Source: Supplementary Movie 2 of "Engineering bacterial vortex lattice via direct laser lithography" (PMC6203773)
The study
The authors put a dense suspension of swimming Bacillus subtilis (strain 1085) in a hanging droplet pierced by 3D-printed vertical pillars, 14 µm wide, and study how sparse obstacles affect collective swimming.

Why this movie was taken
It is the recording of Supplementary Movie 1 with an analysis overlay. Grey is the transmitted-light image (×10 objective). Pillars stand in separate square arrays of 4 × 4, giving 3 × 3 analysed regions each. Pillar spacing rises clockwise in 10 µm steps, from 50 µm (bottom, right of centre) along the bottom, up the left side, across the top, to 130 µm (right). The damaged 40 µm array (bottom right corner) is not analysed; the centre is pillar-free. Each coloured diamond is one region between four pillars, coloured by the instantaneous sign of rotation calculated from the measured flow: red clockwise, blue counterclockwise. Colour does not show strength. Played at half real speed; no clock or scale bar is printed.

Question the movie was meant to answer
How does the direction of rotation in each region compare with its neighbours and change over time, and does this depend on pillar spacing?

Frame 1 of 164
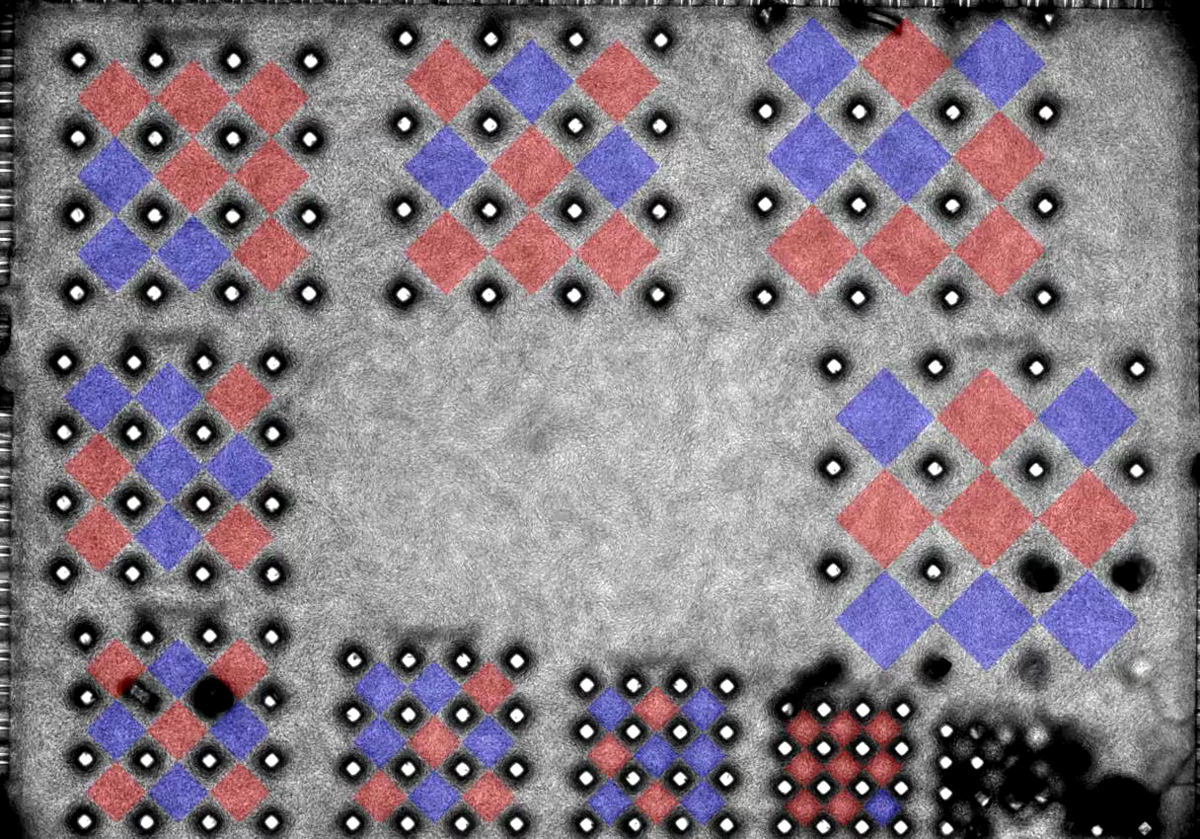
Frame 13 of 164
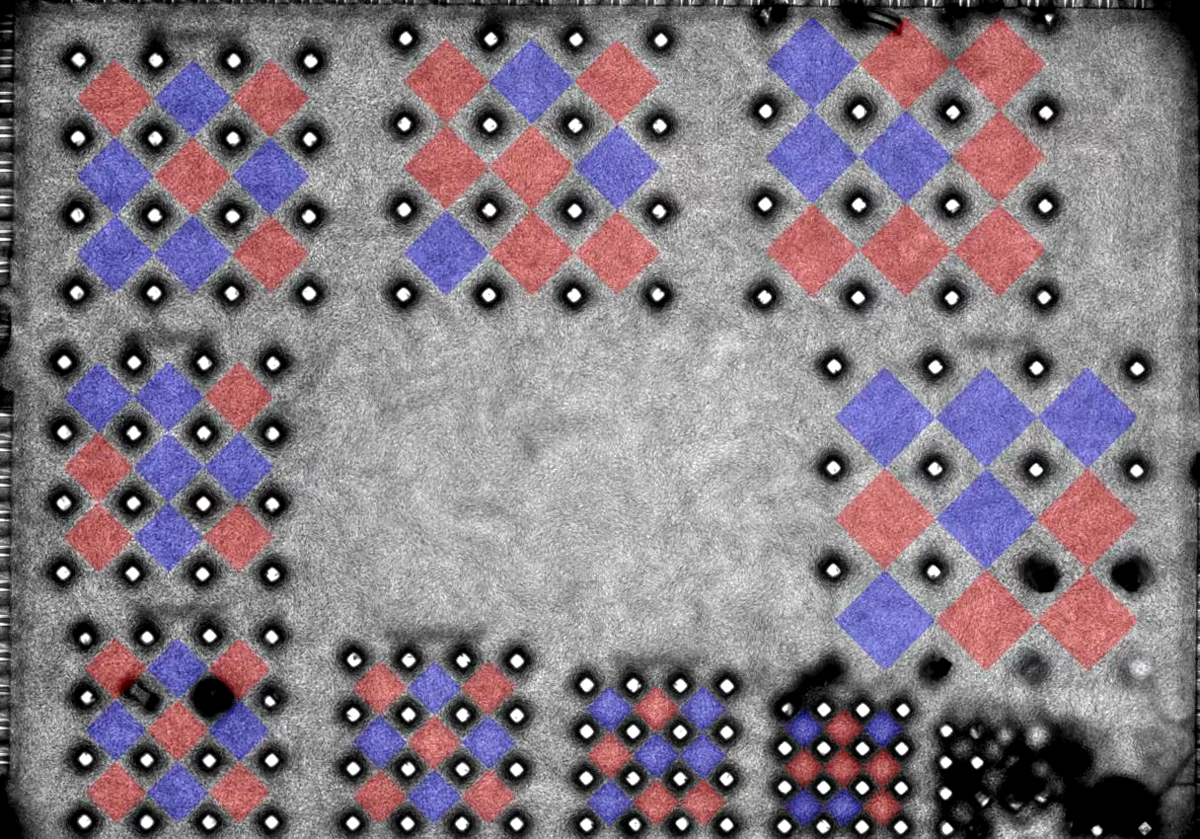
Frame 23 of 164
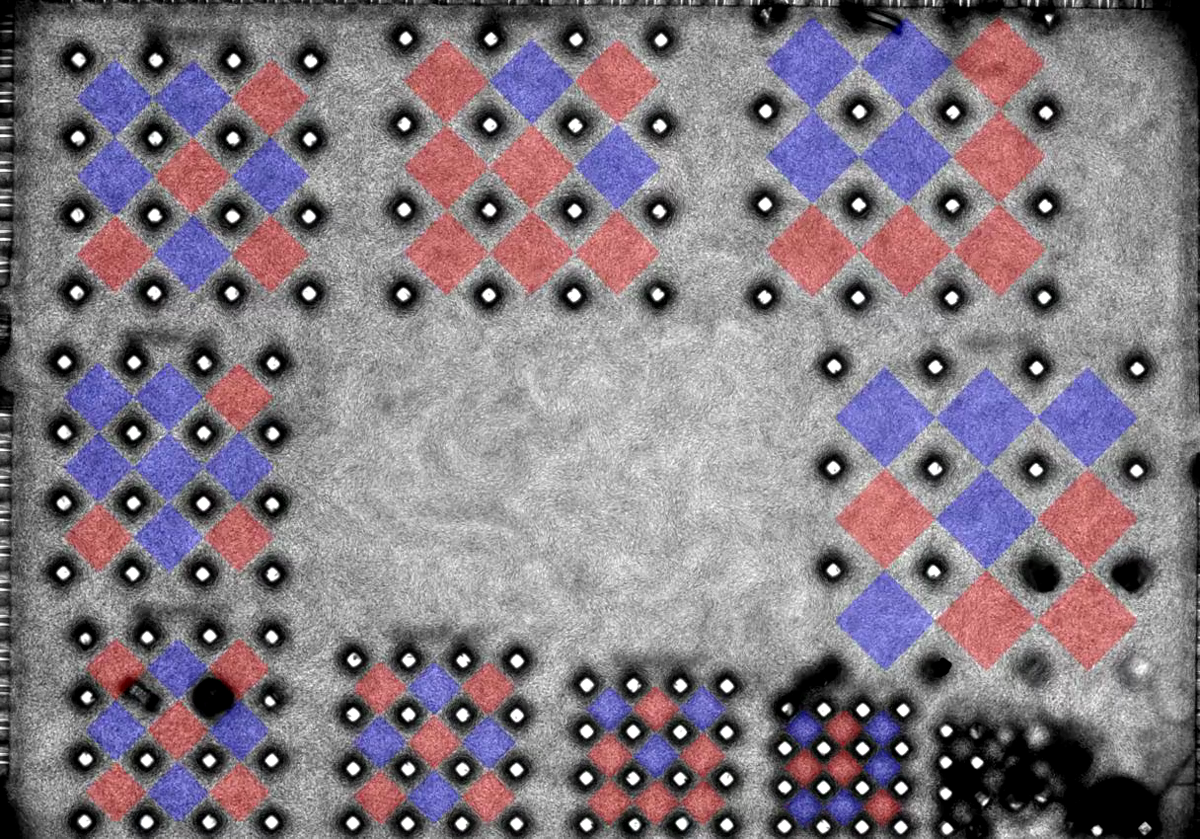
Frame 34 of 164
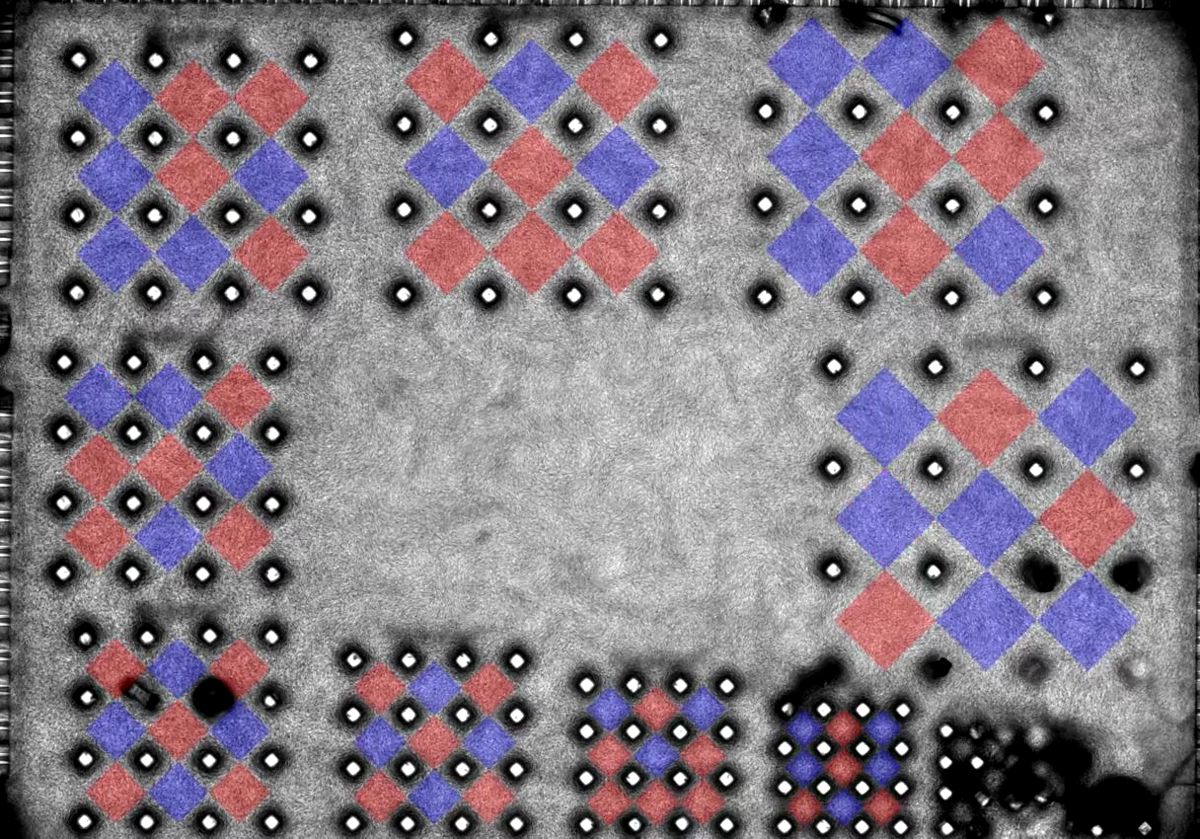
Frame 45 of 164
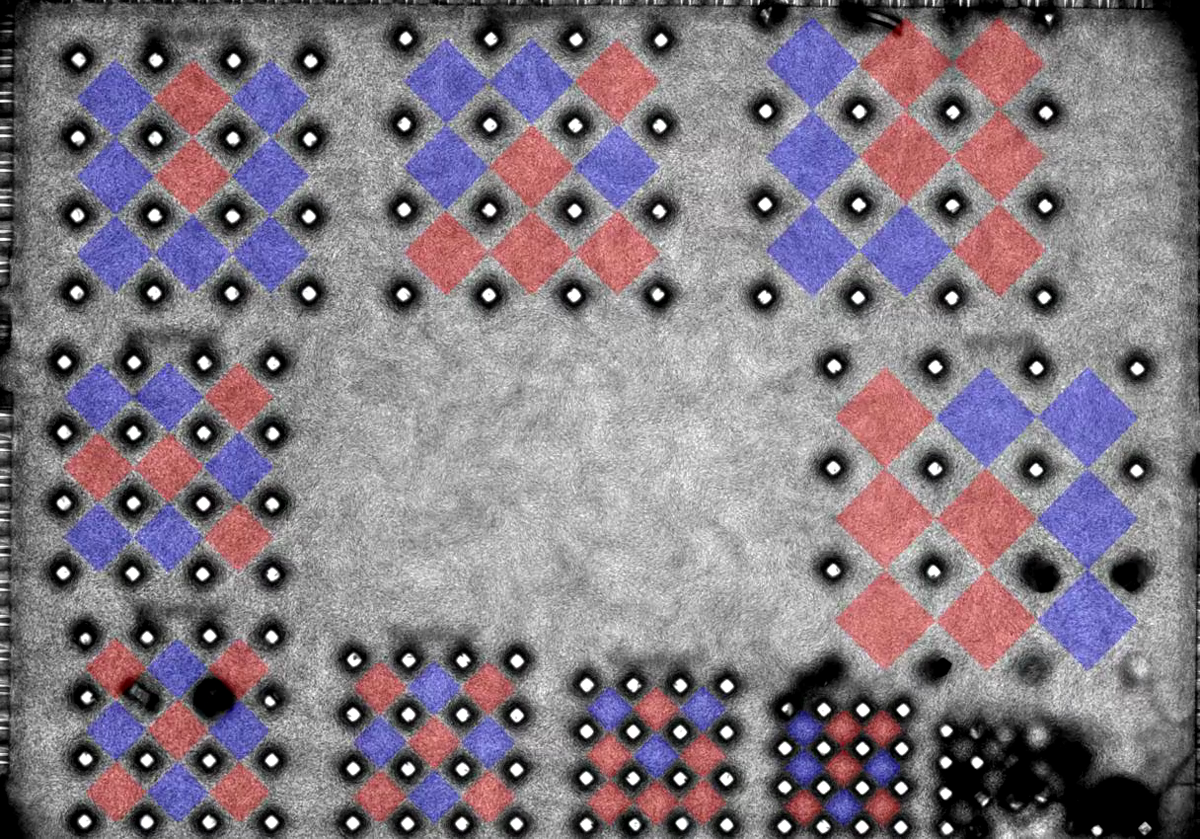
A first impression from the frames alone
Arrays called disordered contain one nearly locked corner, with the same phase at every spacing from 70 to 120 µm. Seen: at 110 and 120 µm the lower-right corner swirl is clockwise in all 48 sampled frames, although these arrays show almost no average alternation. At 110 µm the middle of the row facing the pillar-free centre changes sign only once across the samples, between frames 98 and 103. From then on the corner and its two neighbours alternate to the end. The same trio alternates at 120 µm from about frame 52 to the end, while the centre region flickers. At 100 µm it alternates in nearly every sample except frames 38-45. It has the same phase as the permanent trio at 70 and 80 µm, and as the trio at 90 µm for much of the movie. The notes score whole arrays and miss this. Inference: wide spacing may lose order from part of the array while a pinned fragment survives. A steady local stream could set that corner, or a fixed bias in the flow measurement could hold its sign. The corner does not face the free centre in all these arrays, so a shared cause is not obvious.

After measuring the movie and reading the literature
The "locked" corner swirls let go after 5 s
In three widely spaced pillar arrays, the bacterial swirl in one corner seemed to hold its spin throughout a 5 s clip, but all three reverse within the next 3.5 s of the longer recording, so they were long-lived but not locked.

Dense swimming bacteria form swirls between pillars. Around 70 µm spacing neighbouring swirls counter-rotate stably; above about 90 µm the flow is close to turbulent. The first reader saw, inside three wide arrays, one corner that seemed never to reverse and, with its two neighbours, to keep the alternating pattern of the ordered arrays.

Limits first: only 10 s from one device has these arrays. A refill, a rotated device or the full minute was unavailable, and a mirrored-image analysis was not run.

Most of the observation is in the colours. The lower-right corner is clockwise in 164/164 frames at 110 µm and 160/164 at both 100 and 120 µm. Two details fail: the 120 µm corner reverses at frames 34-36 and 39, and the 110 µm trio holds its phase for only 38% of the clip.

A fixed analysis offset is unlikely. Independent flow measurement on Supplementary Movie 1 matches the authors' sign in over 95% of wide-array region-frames and in all of the stronger half; these corners rotate strongly.

What fails is "locked". Movie 2 is the first 164 of Movie 1's 327 frames, about 5 s. In the other 5 s, 3 of 3 corners reverse, at 6.7, 8.4 and 6.1 s. Their clockwise fractions fall to 0.47, 0.69 and 0.60, and the trios hold phase for 13-29% of the time. The same measurement finds the 70 and 80 µm patterns intact. Other trios become the orderly ones.

A 5 s clip is short for these swirls. Time-weighted mean runs at 100-120 µm are 3-4 s, some up to 9.7 s, and 10 of 72 wide-array windows show one sign.

Some measurements go the other way. Three arrays sharing a site and phase is unusual in the first clip (1.6-3.1% of surrogates, chosen after the fact), though not in the second (34-71%) or over 10 s (22%). All three corners keep a clockwise average in the second half, and wide-array regions keep some memory (correlation 0.58). So a weak site preference is possible; coincidence is my inference, not a result.

The paper's time-averaged map agrees with no lock: these corners are pale, and the 110 µm bottom-middle is clockwise, opposite to the claim (by eye). The authors describe short-lived order at wide spacing and less stable edge swirls. In the 9 × 9 experiment the 90 µm corner reverses more often than two interior sites (approximate).

What remains is modest: one of 36 swirls, near the top wall at 120 µm, holds for about 10 s and already shows in Fig. 1a.

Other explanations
1. Ordered fragment pinned by pillars (about 4%). For: alternating phase equal to 70-80 µm; strong spins; corners clockwise 0.73-0.84 of 10 s. Against: 3 of 3 reverse at 6.1-8.4 s; pale in Fig. 1a. In the 9 × 9 array the 90 µm corner is clockwise 46% of the time with about 62 sign changes, against 28 and 38 at two interior sites. Zero colour values in some of those frames make the counts approximate, and 90 µm is not one of the wide arrays.
2. Fixed bias of the flow measurement (about 1%). For: the overlay shows sign only; mean spin over the 36 wide-array regions is slightly clockwise in both halves. Against: that mean is only -0.6 and -1.9 µm/s, against -28 to -33 at the corners; separately written velocimetry agrees on every stronger-half spin; signs reverse later. Mirrored-image test not run.
3. Steady local stream lasting beyond the clip (about 5%). For: half-to-half memory of 0.58 and the retained clockwise mean. Against: the corners do not release together and Fig. 1a shows no strong lasting rotation there. Flow outside the arrays was not analysed.
4. Transient alternating coupling lasting seconds at 100-120 µm. This is compatible with the best explanation and with the paper's negative mean order at these spacings (Fig. 2c); it was not separated from chance here.

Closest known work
Nearest: PMC6203773 (source; opened). Same: recording, arrays, swirl lifetimes of seconds, fluctuating partial order at 100 µm and above. Differs: it scores whole arrays and does not discuss single regions of the wide arrays. What is left as new: nothing beyond region-by-region numbers for 10 s, since Fig. 1a already maps every region.
PMC11929451 (Nishiguchi et al. 2025; opened by keyword passages). Same: confined bacterial swirls lose persistence and begin to reverse as confinement widens. Differs: isolated cylindrical wells, periodic reversals, no pillar arrays in the passages read.
PMC8463610 (active vortex crystals; abstract only). Same: order and melting of a vortex lattice. Differs: simulation of self-formed crystals.
PMC4742889 (flow-vortex lattices; abstract only). Same: vortices ordering into lattices. Differs: friction-controlled theory and simulation.

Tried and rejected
- Spliced or repeated frames: frame-to-frame change is uniform (12.2-13.4 grey levels), and 8 of 8 tested frames, from first to last, map one-to-one to Movie 1.
- Overlay sign errors near zero: excluded for the three lower-right corners (97-100% agreement each).
- Other corners as controls: the lower-left trio at 100 µm alternates for 0.90 and the upper-right at 110 µm for 0.84 of the second half, when the lower-right ones have decayed.
- Surrogate test: against my reading in the first clip (1.6-3.1%), but scored on the clip that prompted the claim; not unusual in the second.
- Not run: mirrored-image flow analysis; flow outside the arrays.
- Wide arrays in another device: none among the movie descriptions.
- Four literature topics beyond the source search gave no locked corner in the titles and openings returned.

